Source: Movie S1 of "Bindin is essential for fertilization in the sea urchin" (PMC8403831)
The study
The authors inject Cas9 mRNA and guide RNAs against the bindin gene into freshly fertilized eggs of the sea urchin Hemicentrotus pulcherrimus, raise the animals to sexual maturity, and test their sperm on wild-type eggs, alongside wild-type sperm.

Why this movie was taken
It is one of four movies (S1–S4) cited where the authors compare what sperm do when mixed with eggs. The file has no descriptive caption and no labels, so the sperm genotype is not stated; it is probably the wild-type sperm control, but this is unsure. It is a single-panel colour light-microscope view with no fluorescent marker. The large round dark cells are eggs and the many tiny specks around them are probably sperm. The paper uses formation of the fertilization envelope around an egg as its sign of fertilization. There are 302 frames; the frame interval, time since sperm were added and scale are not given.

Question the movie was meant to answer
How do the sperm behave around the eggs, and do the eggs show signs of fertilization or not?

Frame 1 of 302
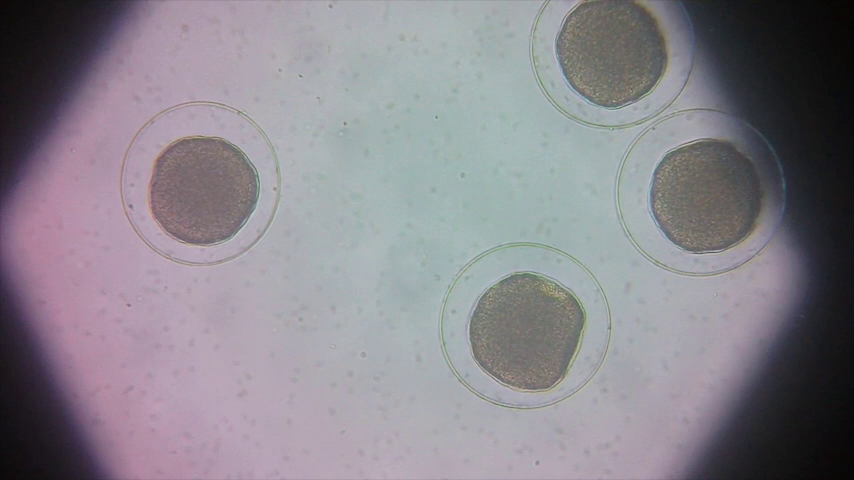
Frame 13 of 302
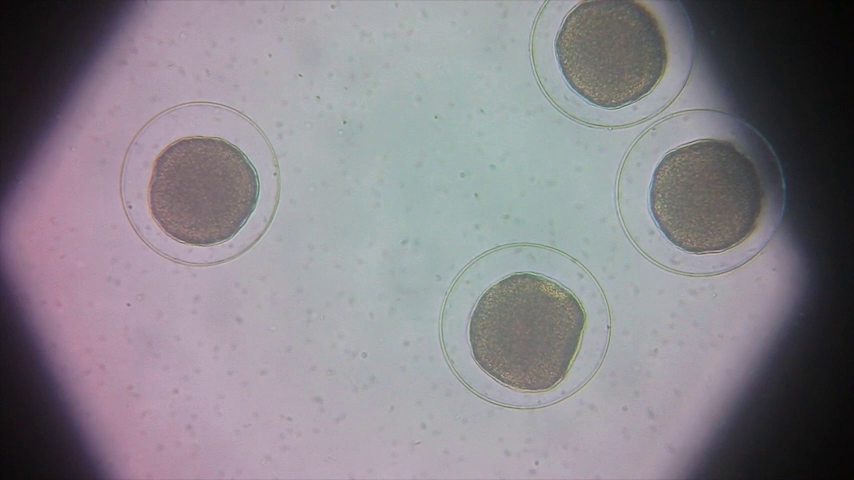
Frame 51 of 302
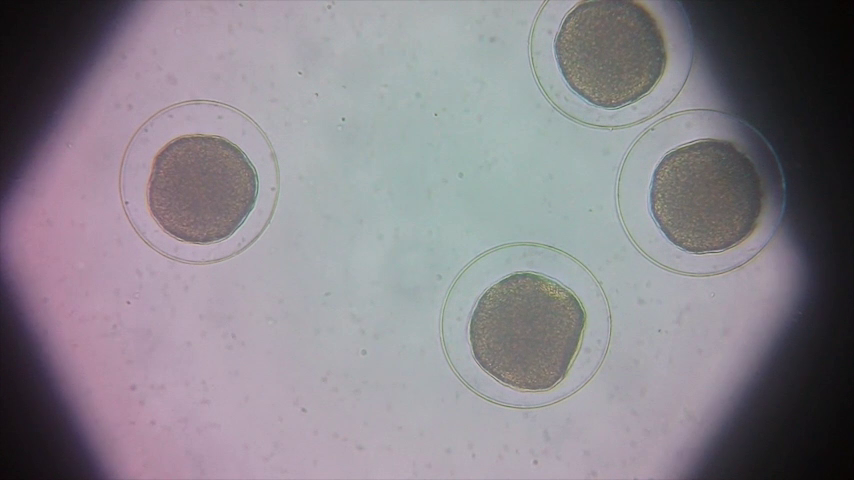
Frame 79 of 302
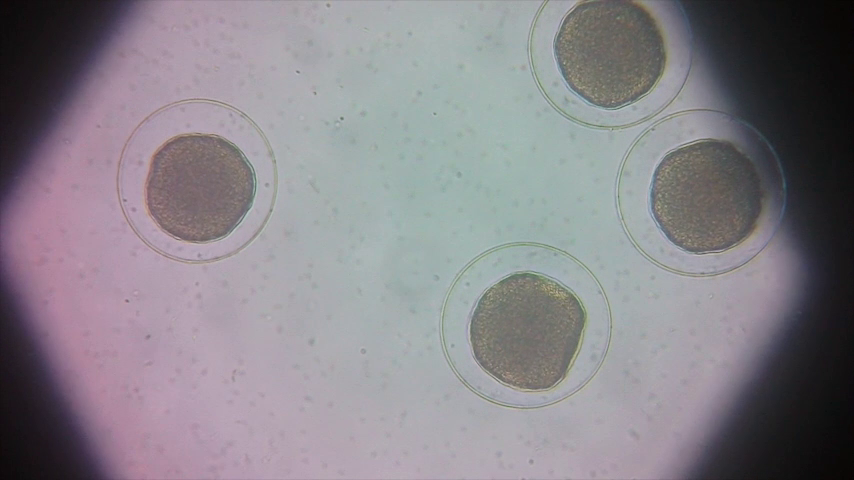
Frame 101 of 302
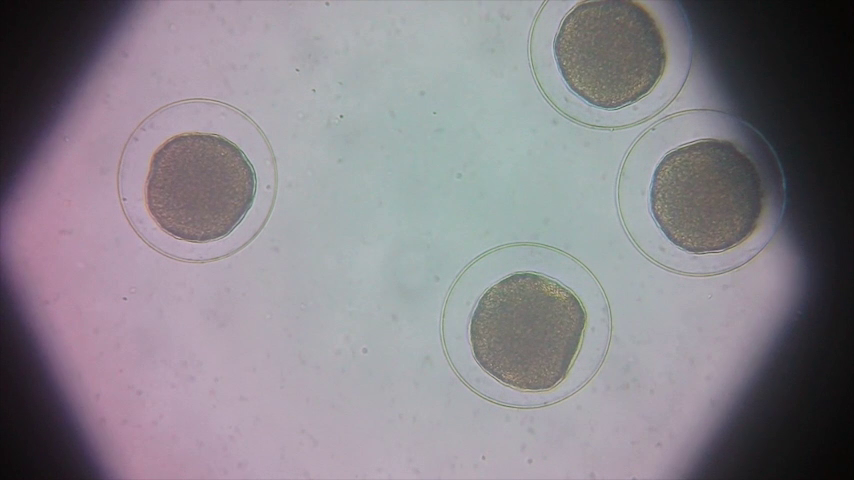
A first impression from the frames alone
A slow speck loops beside the egg in the opposite sense to the free sperm. Seen: one dark speck follows a repeated closed path for about eight loops of about 25 frames each. It moves at about a quarter of the free sperm's speed, turns the other way, and always stays inside the envelope's outline. Known: sea urchin sperm circle with a preferred handedness at a surface, so a cell on an oppositely facing surface appears to turn the other way. Inference: it may be a live sperm caught under the envelope at activation, swimming against the inner face and slowed by hydrated perivitelline material. That would mean a sperm can be excluded from fusion yet stay motile between the egg and its coat. A sperm on the outer face of the sloping envelope, or a small microbe, would look much the same because depth is unresolved.

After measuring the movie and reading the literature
A slow speck circles beside a fertilized egg
One slow speck loops beside a fertilized sea urchin egg in the reverse sense to sperm in open water, but ordinary full-speed sperm seen over the egg coats also turn the reversed way (28 of 33 tracks), so the reversed sense does not show that the speck is trapped under the coat.

Two tests that would settle this, depth and identity, cannot be run on these files. What follows rests on one speck on one of four eggs.

When a sea urchin egg is fertilized its coat lifts off as the fertilization envelope, leaving a clear space. The first reader saw a slow speck looping there, against the sense of free sperm, and wondered whether a sperm had been caught beneath the coat.

The speck is real. Two trackers follow it for about 213 frames. It makes about eight clockwise loops of 23-27 frames, at about 1.4 px/frame in projection, against a median of 5.6 in open water. It never passes outside the envelope line.

Its reversed sense is not special. In this movie, 130 of 132 open-water tracks turn counter-clockwise, while 28 of 33 tracks over the envelopes turn clockwise at full speed. One of the reader's own refuting conditions is thus met in part: ordinary sperm show the reversed sense, though not the slowness. Tracks near the outline are mixed, 11 to 14. In S2, 14 of 20 tracks over envelopes are clockwise and 1 counter-clockwise, but some are pieces of one path, and open water there is mostly still specks and gives no clean contrast. Why the sense reverses is untested; a swimmer of fixed handedness on an oppositely facing surface would do it.

The loop is squashed along the egg's radius as a circle lying on the envelope would be: six of seven loops are within 0.05 of a prediction with no fitted parameter, one is off by 0.15. A constant tilt fits nearly as well, and a tilted loop swum freely in the space is not ruled out. Geometry cannot say which face.

In S2 one slow speck starts 4.6 px outside the envelope line and ends about 1 px inside. So a slow object that seems inside can be outside. It did not loop, and its net turn was the other way, so it is a caution about projection, not a second case.

I favour a slow sperm near the outer face (about 60%) over one trapped inside (about 22%), chiefly because sperm are plentiful outside; that the full-speed tracks over the envelopes are outside is assumed. The slowness stays unexplained.

The paper's text as read, supplement and Fig. 2 do not discuss it. The nearest paper opened describes sea urchin sperm circling at flat glass, with a 0.9 s period, similar to this one if the movie is 30 frames/s. What remains as new is the sense of turning over raised envelopes in this movie and one unexplained slow cell: modest, and probably ordinary surface swimming.

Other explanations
1) Live sperm under the envelope, on its inner face or in the space (about 22%): stays inside the line for 213 frames and is slow, as in a gel. But the loop drifts away from the line, so staying inside is expected for the outer face as well, and the reversed sense is shared by 28 of 33 full-speed tracks. If those too were inside, this rival would gain; their face was not measured. 2) Microbe or other motile cell (about 8%): no flagellum resolved; period near that of sperm speaks mildly against. 3) Sperm at the glass seen through the space (about 5%): open-water sperm are 130 of 132 counter-clockwise. 4) Artefact or debris (about 2%): two trackers agree. Remainder (about 3%): other.

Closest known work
Nearest opened: PMC4557273 (passages read): Arbacia sperm circle at glass, radius 23.5 um, 160 um/s, period 0.9 s. Same: surface circling, and a similar period if this movie is 30 frames/s (assumed). Differs: flat glass, not an envelope; no reversed sense in the passages read. Left as new: the sense of turning over raised envelopes in this movie, and one slow cell there. PMC9100012 (passages read) and PMC9563080 (passages read): fertilized sea urchin eggs with sperm on or in them, no swimming in the space in the passages read. PMC12894720 (not opened; abstract): sperm tracked in the mouse perivitelline space. PMC4667638 (not opened): sperm swimming within a micrometre of a surface. PMC8449323, the commentary on the paper, could not be opened.

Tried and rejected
Nearest-neighbour tracker lost the speck at frame 98; replaced by a predictive one checked by eye. First constant-turn tracker found only 4 tracks at a high threshold; at a lower one 195, with 0 in shuffled frames. Gap to the envelope line cannot tell inner from outer face, since the loop stays away from the edge or reaches only to the line. S3 as a control failed: 394 clockwise and 391 counter-clockwise tracks are mostly false rings along the moving egg rims. Telling depth from colour fringes was considered, not run. Searches on trapped sperm and envelope swimming found no matching report.

